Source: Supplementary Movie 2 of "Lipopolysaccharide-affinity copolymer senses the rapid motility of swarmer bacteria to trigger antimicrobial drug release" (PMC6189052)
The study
The authors build mesoporous silica particles whose pores can hold an antibiotic and are covered by a positively charged copolymer held on by electrostatic attraction. The copolymer carries a peptide chosen to bind lipopolysaccharide of Gram-negative bacteria. They examine how these particles behave among swarming bacteria of different kinds.

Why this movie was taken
It films a multi-layered swarming colony of Bacillus subtilis, a Gram-positive species, on 0.5% agar with drug-free particles. The copolymer is labelled with the dye Atto 647N. Wide-field microscope, 20x air objective, one greyscale panel, with two alternating kinds of illumination: white light shows the bacterial colony; red light (633 nm) shows fluorescence of the labelled copolymer (bright). Listed switches: red at 0.561, 11.473, 20.868 and 31.615 s; white at 9.791, 15.527 and about 25.2 s. The camera rate is 30 frames per second; no clock is printed. The field is about 120 x 120 µm (512 x 512 pixels); no scale bar.

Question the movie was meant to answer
What, if anything, happens to the labelled copolymer on the particles within a colony of moving B. subtilis?

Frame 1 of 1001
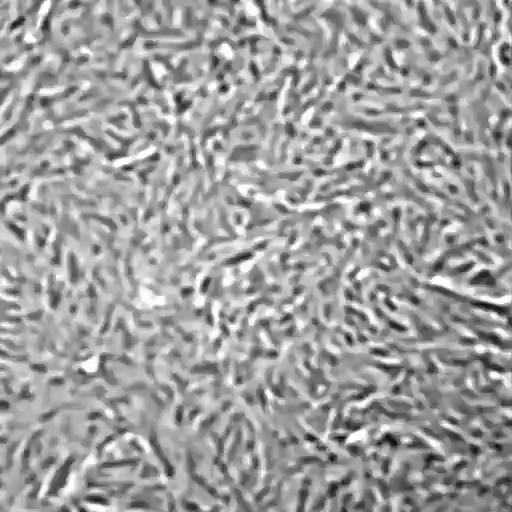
A swarm of *Bacillus subtilis* fills the field, its rod-shaped cells packed in several layers. White light shows the cells but not the copolymer's dye. Short, locally parallel streaks mark neighbouring rods lying side by side, most clearly toward the right, while elsewhere orientations are jumbled, as expected where layers overlap and small groups of cells cross. In other swarms of this species, cells driven by many flagella move through a thin, surfactin-wetted fluid film as rafts and whirls that constantly form and break up; one frame cannot show that motion.

Drug-free silica particles sit somewhere among the cells, capped by a cationic copolymer held on only by charge. A few compact bright patches could be particle clusters, but could equally be overlapping cells or gaps.

The experiment asks whether this crowd can strip the caps. *B. subtilis* lacks an outer membrane and therefore the lipopolysaccharide the peptide was chosen to bind, yet its teichoic acids are anionic and could still compete for a positive polymer, while collisions and flow could shear it off. Retained copolymer should stay as compact fluorescent spots, even if carried around; released copolymer should dim there and spread into the fluid or onto cells. No fluorescence is visible yet to judge this.

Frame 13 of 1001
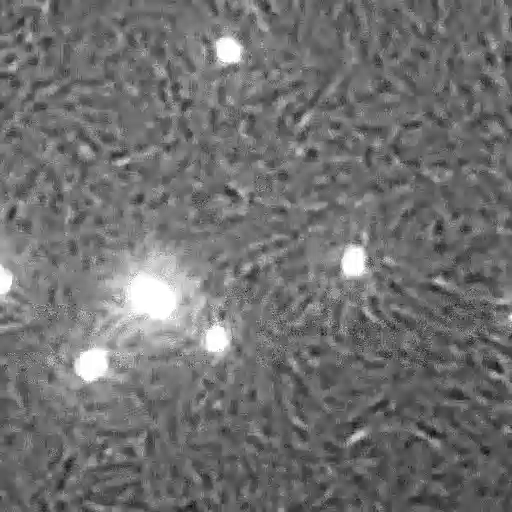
The labelled copolymer first becomes visible here, held in compact patches on what are probably particles or particle clusters within the *B. subtilis* swarm. These patches brighten together while the image of the cells fades, so the rise comes from the change of illumination and not from copolymer accumulating. At least two of the ambiguous bright patches noted earlier, the large one and its lower neighbour, stay in place and turn out to carry copolymer, so they were not just cell overlaps or gaps.

Over these 0.4 s the swarm keeps reshuffling, with streaks of aligned rods forming and dissolving around the patches. The patches barely shift. Particles may be stuck to the agar, or simply not have met a strong push yet; 0.4 s is too short to tell whether passing cells can carry them.

The largest patch has a diffuse halo. Out-of-focus light scattered through the layered cells could produce it, as could copolymer already shed; one early view cannot decide, and the saturated cores could hide modest loss.

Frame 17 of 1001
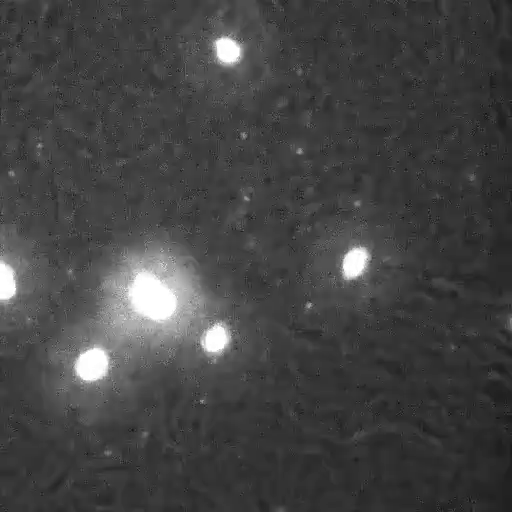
With the view now almost entirely copolymer fluorescence, most of the detectable label sits in the same compact patches, and none of them visibly empties or travels over about 0.13 s. The *B. subtilis* cells have faded with the white light rather than stopped or left, and the faint rod-like streaks still showing are probably leftover cell image.

Losing the cell contrast uncovers a second population: dim, point-like specks scattered through the swarm, several holding position over the last few frames. They are probably single particles or tiny clusters still wearing copolymer, although shed copolymer aggregates would look similar.

The halo around the largest cluster persists without white light, so it is copolymer fluorescence. Weaker halos surround other patches, which fits scattering and defocus but does not exclude released polymer. No rods stand out as newly labelled, so there is no sign yet of strong copolymer transfer to the Gram-positive surface; weak binding could go undetected beside saturated patches.

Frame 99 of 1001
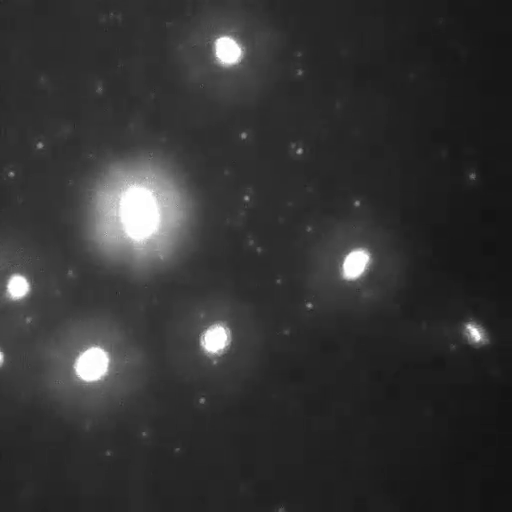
The swarm, now unseen in red light, is evidently still moving, because it carries and turns copolymer-bearing clusters. The largest holds its place for over a second while beginning to turn, then travels roughly 20 µm in about 1.4 s, rotating as it goes. Collective pushing and flow by flagellated rafts probably drive this, since diffusion could not move so large a body so fast. A touching pair at the left separates, one member leaving along a different path from its partner, while another cluster enters from the right.

Four other clusters and many specks stay put, probably stuck to the agar or below the moving layers, although the rightmost of the four tilts to and fro on its spot, so it is probably tethered while cells push it.

The halo travels with the largest cluster and leaves no visible trail, which favours scattered or defocused light over copolymer shed into the fluid. The caps therefore appear largely retained despite being jostled, though saturated cores could hide partial loss.

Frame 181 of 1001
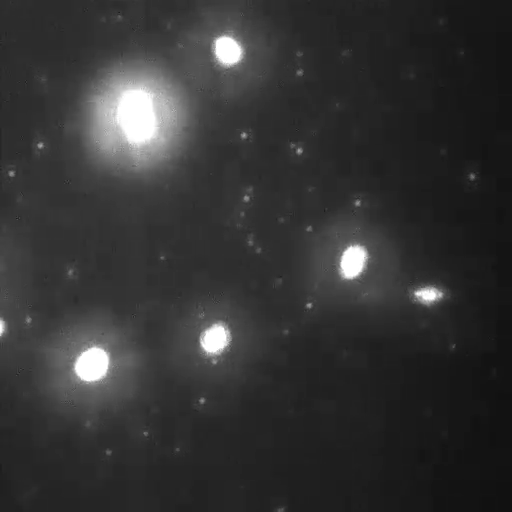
The unseen *B. subtilis* swarm keeps driving the particle clusters in bursts. The largest creeps at first, then is swept about 15 µm in half a second (roughly 30 µm/s), and afterwards lingers while turning repeatedly. Such a run followed by spinning in place fits a passing raft that hands the cluster to a local whirl, though the cells themselves are not visible. Meanwhile, the smaller elongated cluster on the right drifts inward about 13 µm, reorienting as it goes, and the left one drifts to the field edge until only a rim of it still shows. The tethered cluster goes on rocking about its position.

The copolymer remains with the moving clusters. The halo follows the largest one and its vacated site goes dark, leaving only a stationary speck already present under the halo, not newly shed material. The right-hand cluster, less saturated and so a better test, also stays compact without a trail. Mechanical jostling and Gram-positive surfaces therefore cause no obvious stripping over these 2.7 s, although slow or slight loss could escape detection.

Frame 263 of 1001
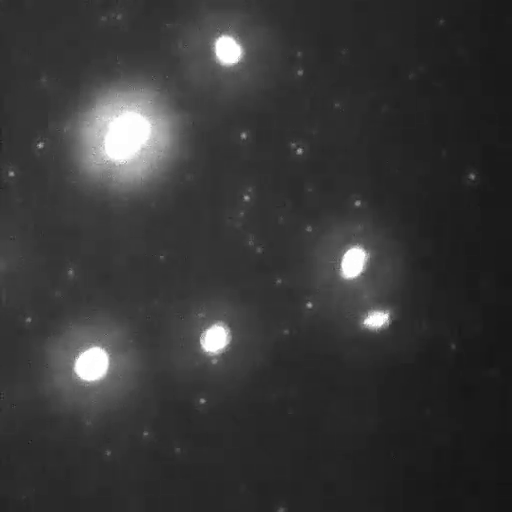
The hidden *B. subtilis* swarm is now pushing the copolymer-bearing clusters in changing directions rather than sweeping them along. The largest cluster drifts about 4 µm one way over the first second, reverses, then moves roughly 9 µm back while its long axis swings, as expected if successive rafts or whirls push it from different sides. The smaller cluster on the right takes a curved path of about 18 µm around its tethered neighbour, ending some 13 µm from where it began and tumbling on the way. That neighbour swings its axis and then swings back, supporting a tether that resists the pushing. The two come within about 11 µm, centre to centre, then part; either crowding cells or flow could have kept them apart. The left cluster, still at the field edge before, has now left.

Neither travelling cluster leaves copolymer behind, and the halo follows every reversal of the largest. The fixed specks, dim enough to reveal losses that saturation would hide, mostly persist without clear fading. So after nearly 9 s in this Gram-positive crowd, stripping remains undetected.

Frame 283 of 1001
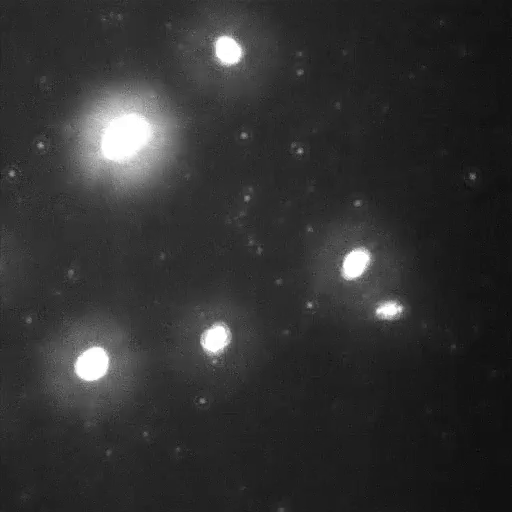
The *B. subtilis* swarm gives the copolymer-bearing clusters only short, local pushes over these 0.7 s. The smaller travelling cluster hardly moves at first, is then carried about 4 µm, mostly within a third of a second, and stalls, its long axis tilting and then swinging back. A small raft pressing on it briefly would explain this, although the cells are not visible. Its tethered neighbour shifts by less than 1 µm and tilts further, while the largest cluster rocks out about 1 µm and returns. These differing motions suggest that forces in the swarm vary over tens of micrometres, though tethering and cluster size also matter.

The copolymer stays with its particles. The moving cluster leaves no trail, and the fixed specks persist. Faint rings now outline several specks, but they emerge together as image detail sharpens, so they are probably defocus or diffraction rings rather than copolymer spreading. There is still no sign of stripping after about 9.4 s.

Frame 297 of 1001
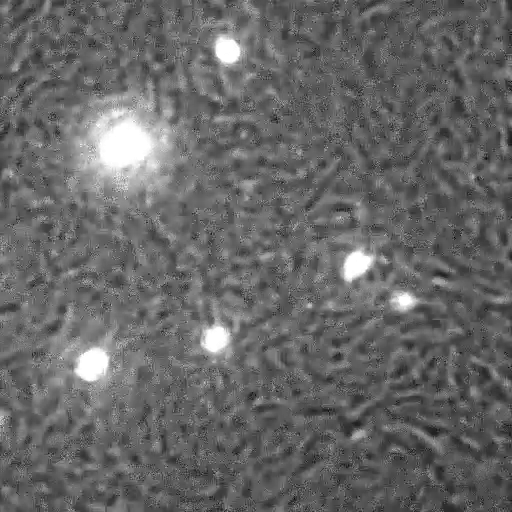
The *B. subtilis* swarm comes back into view as white light returns, with rods still densely packed and reaching close to the clusters. On the lower right, two long curved lines lie just where they lay before the red interval, so they are probably stuck cell chains or features of the agar. Shorter rods line up locally among them, near the smaller travelling cluster, while orientations elsewhere are more mixed. Local alignment of this kind is compatible with rafts, or the flow they create, having pushed the clusters in red light, but one cell view cannot show which rods did so.

Just before, the smaller cluster was carried about 4 µm in under half a second, away from its tethered neighbour. The largest shifted about 2 µm, mostly in the first 0.3 s, then lingered. The others held their places.

While red light lasted, the copolymer stayed compact on the clusters, without trails, and the specks persisted. Their fading now, along with the shrinking halos, follows the illumination change and is not evidence of release. Stripping therefore remains undetected after nearly 10 s, and white light cannot test it further.

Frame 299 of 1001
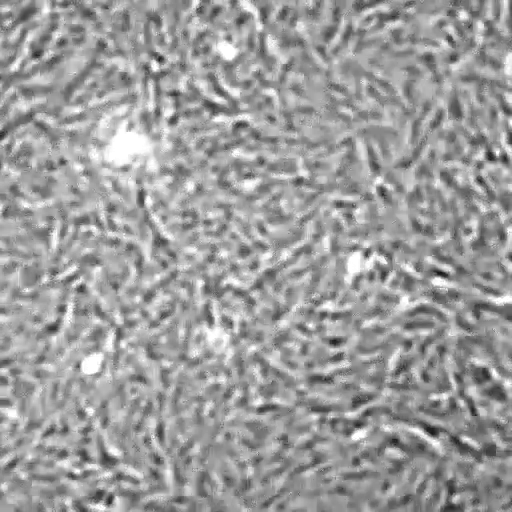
The *B. subtilis* swarm is now seen as a continuous, multilayered crowd in which rods press right up to the copolymer-bearing clusters. In the 0.07 s since the previous frame, white light has taken over, so the cells are emerging from the dark rather than moving in. The long curves on the lower right sharpen exactly where they lay at the start, which fits stuck chains or agar features, with shorter side-by-side rods filling the space between them. Rods lie in the area the largest cluster's halo covered, with no cleared or visibly disrupted zone there, as expected for drug-free particles; this contact gives cells ample opportunity to push the clusters and rub against their caps.

The clusters hold position, but the smaller travelling one can no longer be picked out among the rods, and the lower central one is much fainter. Both changes coincide with the loss of red excitation and probably reflect lost fluorescence contrast, perhaps with overlying cells, rather than stripped copolymer. The next red interval must test whether the caps remain.

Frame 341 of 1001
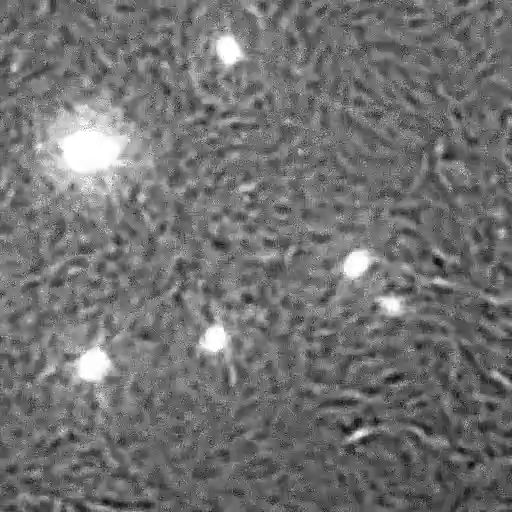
The *B. subtilis* swarm keeps turning over around the particles, which still carry copolymer when red light returns. In the upper right, a curved whorl of rods gives way to parallel files, then a slanted fan, all within about a second, so these aligned groups are short-lived. The largest cluster creeps roughly 3 µm amid the rods for over a second, then shifts about 6 µm in the last quarter second. The lurch probably reflects a brief collective push or flow, although the illumination changes during it and no single raft can be blamed.

All four near-stationary clusters light up again in place, including the lower central one, and a small cluster close to the tethered one is probably the missing traveller. Their earlier dimming was therefore lost fluorescence, not stripping. The halo has moved with the largest cluster, leaving no glow behind.

The long lower-right arc stays fixed throughout while rods beside it reorganise, which strengthens the view that it is an immobile cell chain or agar feature and not part of a moving raft.

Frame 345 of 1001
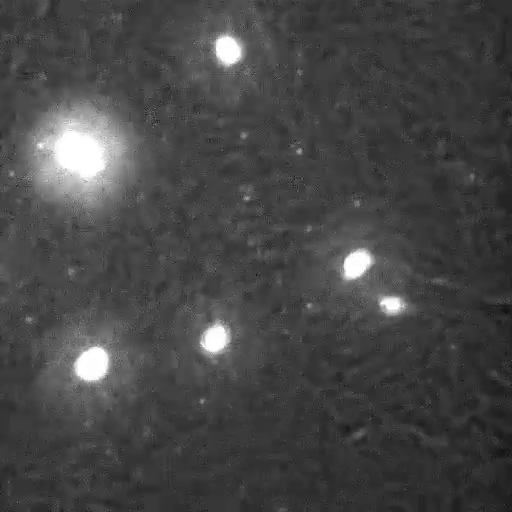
The copolymer is still concentrated on the particle clusters after another 1.7 s or so among *B. subtilis* cells, now viewed almost entirely in red light. The four near-stationary clusters hold position with compact label. So does the small cluster beside the tethered one, now sharply fluorescent and elongated, which strengthens its identification as the missing traveller. Dim specks are also visible again across the swarm, so small, unsaturated deposits of label have survived too, although their brightness cannot be compared while the illumination is changing.

Only the largest cluster clearly moves: it shifts roughly 2–3 µm, mostly in the first 0.07 s, and its long axis tilts. This continues the preceding lurch in the same direction, under a push or flow from the surrounding swarm, though the mixed illumination makes the distance uncertain and two steps cannot show whether the push is ending. Its halo follows, leaving no glow in the vacated area. Cells have lost contrast rather than departed, and none stands out as labelled, so stripping or strong transfer remains undetected.

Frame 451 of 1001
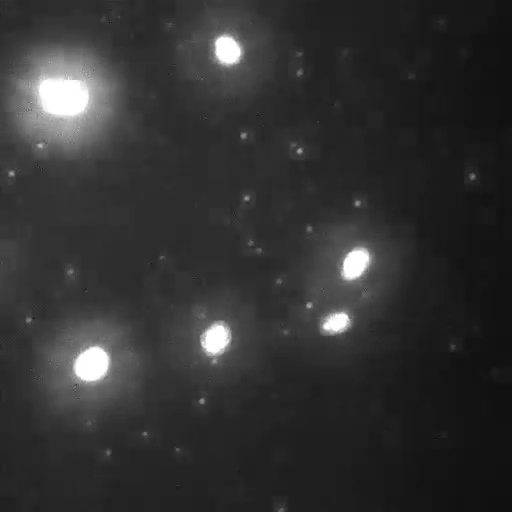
The hidden *B. subtilis* swarm pushes the two free clusters partly together and partly apart, and both keep their copolymer. The largest is swept about 9 µm in the first 0.6 s, turns sharply and goes another 8 µm in a similar time, then lingers, shifting only a few micrometres while its long axis swings back and forth. The smaller one waits about 0.3 s and is then carried nearly 6 µm in half a second, overlapping the largest one's first sweep. It stalls and backs up by about 2 µm over the next second or so, then moves roughly 8 µm more past its tethered neighbour while the largest lingers. A broad flow may have helped both at first; later, separate rafts or whirls probably drive each, since a single drift would keep them together.

On its way, the largest cluster passes over a dim speck, which reappears in the same place. That speck is therefore probably stuck to the agar, beneath the layer in which the cluster travels.

Neither cluster leaves a trail, and the halo vacates each site completely. Specks stand out better because residual white light has gone, not because copolymer was shed, and they hold steady once it has. Stripping remains undetected at about 15 s.

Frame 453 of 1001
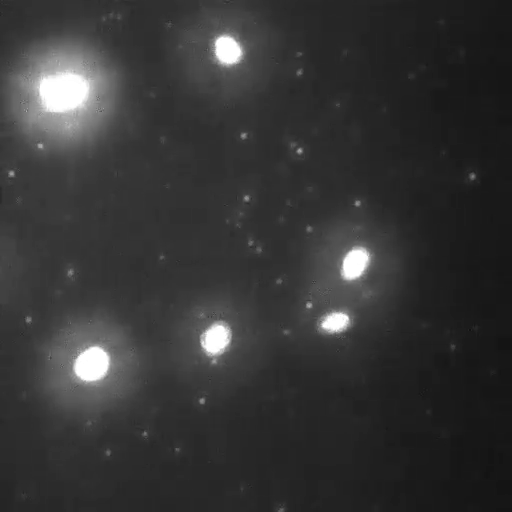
The copolymer stays on its particles through these 0.07 s, and the *B. subtilis* swarm displaces them little. The largest cluster shifts about 1 µm and its outline tilts slightly, continuing the lingering and swinging noted before. A nudge from neighbouring cells or flow could do this, but the cluster's edge was incompletely rendered in the previous frame, so part of the shift may not be real. The smaller travelling cluster and the tethered one stay almost in place.

Many very dim specks now show across the swarm, including far from any cluster. They appear together as the image sharpens, while specks already visible hold position, so they are probably particles or tiny deposits that image compression had hidden, not copolymer just shed. Release from a cluster would more likely spread outward from it, and no such gradient is visible. Stripping therefore remains undetected.

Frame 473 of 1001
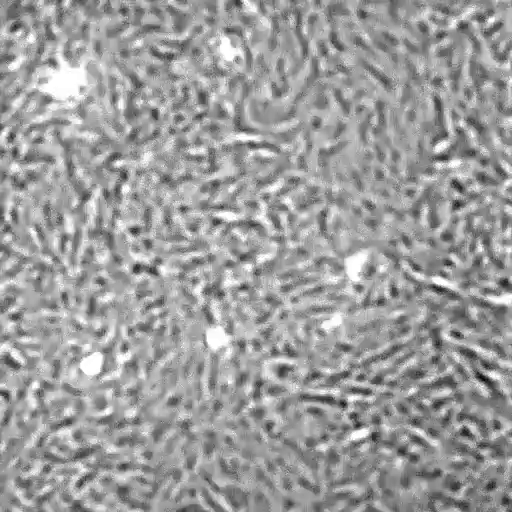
The *B. subtilis* swarm gives the largest cluster one more brief push, then white light returns and shows the crowd around it. The cluster moves about 2.5 µm in the first quarter second while its long axis tilts, then stays within about 1 µm, and the other clusters hardly move. Because the motion continues in fully rendered frames, the nudge suspected earlier was probably at least partly real. An off-centre push by a raft, or sheared flow, could both shift and turn the cluster, but the cells responsible were unseen.

Rods now appear packed up to the clusters' edges: side-by-side files on the lower right, a curved group near the upper centre, and mixed orientations elsewhere. Such patchy order fits the clusters being pushed independently.

The copolymer stayed compact and the specks persisted until red light ended, so this second red interval of about 4 s shows no stripping. The halos vanish with the switch, which is not evidence of release.

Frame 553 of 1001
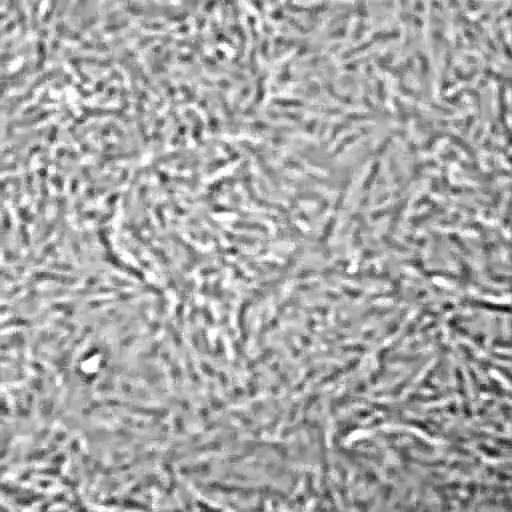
The *B. subtilis* swarm keeps rebuilding its local order over these 2.7 s. On the lower right, slanted files of rods break into a jumble, re-form, flatten to nearly horizontal, then give way to a fan, each lasting roughly half a second. Fast-swimming rods that align on contact and then meet cells heading elsewhere would do this, and such brief pushes fit the clusters' earlier stop-and-start motion. The files repeatedly meet at a chevron in about the same place, perhaps because the fixed arcs nearby, probably stuck cell chains or agar features, constrain traffic.

The lower-left cluster stays put while rods reorganise around it, and small bright remnants mark the upper and tethered clusters. A broken patch near the largest cluster's last site suggests it travels only a few micrometres, whereas the smaller traveller and lower central cluster cannot be followed. The initial loss of bright patches follows the end of red excitation, and what stays bright is probably scattered white light, so neither reports the copolymer.

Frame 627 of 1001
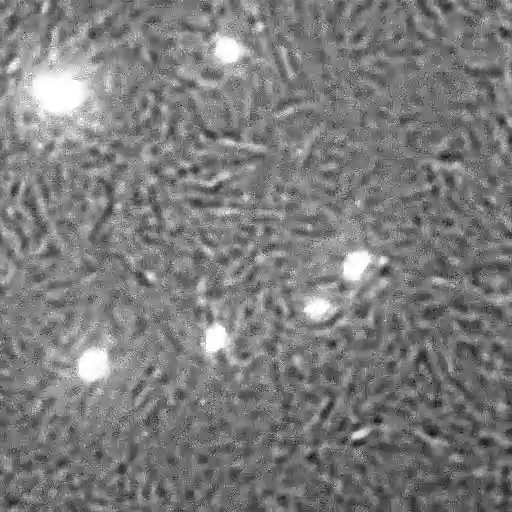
The copolymer is still on its particles after more than 5 s unmonitored among *B. subtilis*: as red light returns, all six clusters show compact label. The four near-stationary clusters light up where they were, including the lower central one that could not be followed. A small cluster beside the tethered one is probably the missing traveller. White light still contributes, so brightness cannot be compared, but no cluster has visibly emptied and no rods stand out as labelled.

The largest cluster lies within about 3 µm of the broken patch noted earlier, which hovered near that spot throughout, so that patch was probably the cluster itself, only creeping. Meanwhile, a whorl of rods formed in the upper right and opened into steep files within about a second, showing that the swarm stayed active. Several rods left of centre kept their places and orientation; these are probably stuck or non-motile cells beneath the moving layers.

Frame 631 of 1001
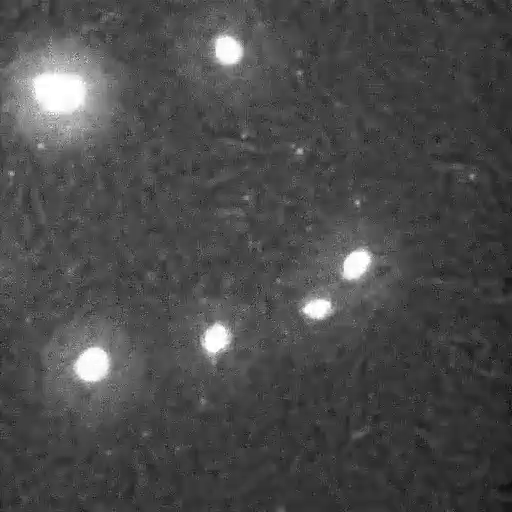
The copolymer is still concentrated on its particles about 21 s into the movie, after a further stretch of more than 5 s among *B. subtilis* that could not be monitored. Now that red light dominates, all six clusters show compact label, and the small one beside the tethered cluster is sharply elongated, which supports its identification as the missing traveller. Dim specks also reappear across the swarm, so small deposits, less able than saturated cores to hide a loss, have kept detectable copolymer too, although partial loss cannot be measured during the switch.

Over these 0.13 s no cluster clearly moves. Even the largest shifts well under 1 µm, so the swarm is giving it no strong push at this moment.

The halos return centred on clusters, with no glow at vacated sites, which again fits scattered or defocused light. The faint rod-like streaks match cells seen in white light and are probably leftover image rather than labelled rods. Stripping or strong transfer to the Gram-positive surface remains undetected.

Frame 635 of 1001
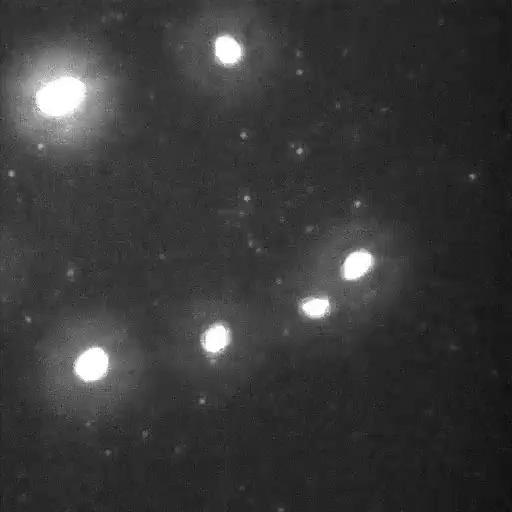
The copolymer remains on its particles at about 21 s, and the clearing red-light view now gives a better test of whether any passed to *B. subtilis*. The faint rod-like streaks seen 0.13 s ago have almost all vanished while the clusters and specks stay bright. Rods carrying much label would have stayed visible, so the streaks were leftover cell image, as suspected. One weak streak left of centre, where apparently stuck rods were noted, is probably the same residue. Weak binding to the Gram-positive wall could still go undetected.

The specks already visible hold position, and fainter ones emerge across the swarm as the residue clears, without clustering around any large source, which argues against fresh shedding.

The largest cluster appears to shift about 1 µm and tilt, and the small traveller moves about half that. Swarming cells may be nudging both, but the largest one's outline was blocky until now, so part of its motion may not be real.

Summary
*Bacillus subtilis* fills the field as a multilayered swarm whose rods align into files and whorls that re-form within about a second. It drives particle clusters capped with labelled copolymer by short pushes and local whirls, probably from rafts of flagellated cells and the flow they create, although the responsible cells were never seen during red light. Between 0.6 and 6 s the largest cluster was swept about 20 µm, then about 15 µm at roughly 30 µm/s, turning as it went. Until about 9.8 s, the pushes became shorter and often reversed. During the second red interval (11.5–15.5 s) the largest and the smaller travelling cluster shared part of one burst, then moved at different times. In white light the rods pressed up to the clusters. When red light returned near 21 s, six clusters and many specks still carried compact label; four clusters stayed near their original sites, one of them rocking as if tethered. My notes stop at 21.1 s (frame 635). In the remaining red periods, to 33 s, the largest and four near-stationary clusters and most specks still carry compact label; a small cluster that has appeared about 44 µm from the traveller's last site is probably the traveller, carried there unseen.

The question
The copolymer showed no visible change: it stayed on the particles. The movie answers this clearly for large-scale stripping, and partly for slight or slow loss. Frames 99–283 show clusters carried without trails, with halos following them and vacated sites falling to background. Frames 345–453 and 627–635 show label still compact after unmonitored intervals. Dim specks, unsaturated and so more sensitive, persist at the same sites from frame 181 to frame 1001 without a steady fall in brightness, and frame 635 shows no clearly labelled rods. In the study's companion movie of Gram-negative *Proteus mirabilis* with the same copolymer, label runs out in long streaks between the particles; no such streak appears here, so an effect of that size would have been seen. Retention fits a Gram-positive surface without lipopolysaccharide, but the species and agar differ in other ways, so lipopolysaccharide is not proved to be the cause. Saturated cores could hide partial loss, and weak transfer could escape detection.

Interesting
First, the two free clusters move in bursts that only occasionally coincide, and the largest combines runs with turning. The swarm may act as a patchy active fluid whose forces vary over tens of micrometres. In other *B. subtilis* swarms, swirls about 10 µm across last about 0.2 s, and nanorods in the fluid above the cells alternate jumps with lingering (PMC6881698), so flow without contact is possible. I am confident of the motion, less so of rafts as its cause. Simultaneous two-channel imaging and cell-velocity maps, including a non-motile mutant, would test it.

Second, mobility does not follow size: the largest cluster travels while smaller ones, and specks, stay put. Adhesion to agar, or lying beneath the moving layers, probably decides. Immobility is clear; its cause is uncertain. Confocal depth measurements and particles with altered surface charge could separate these.

Third, the lower-right arc keeps its place (frames 1, 341, 473), and rods meet repeatedly at a chevron nearby. A stuck chain of non-motile cells might steer traffic, but an agar feature is possible. Membrane staining with a motility-gene reporter would identify it, and artificial ridges would test steering.

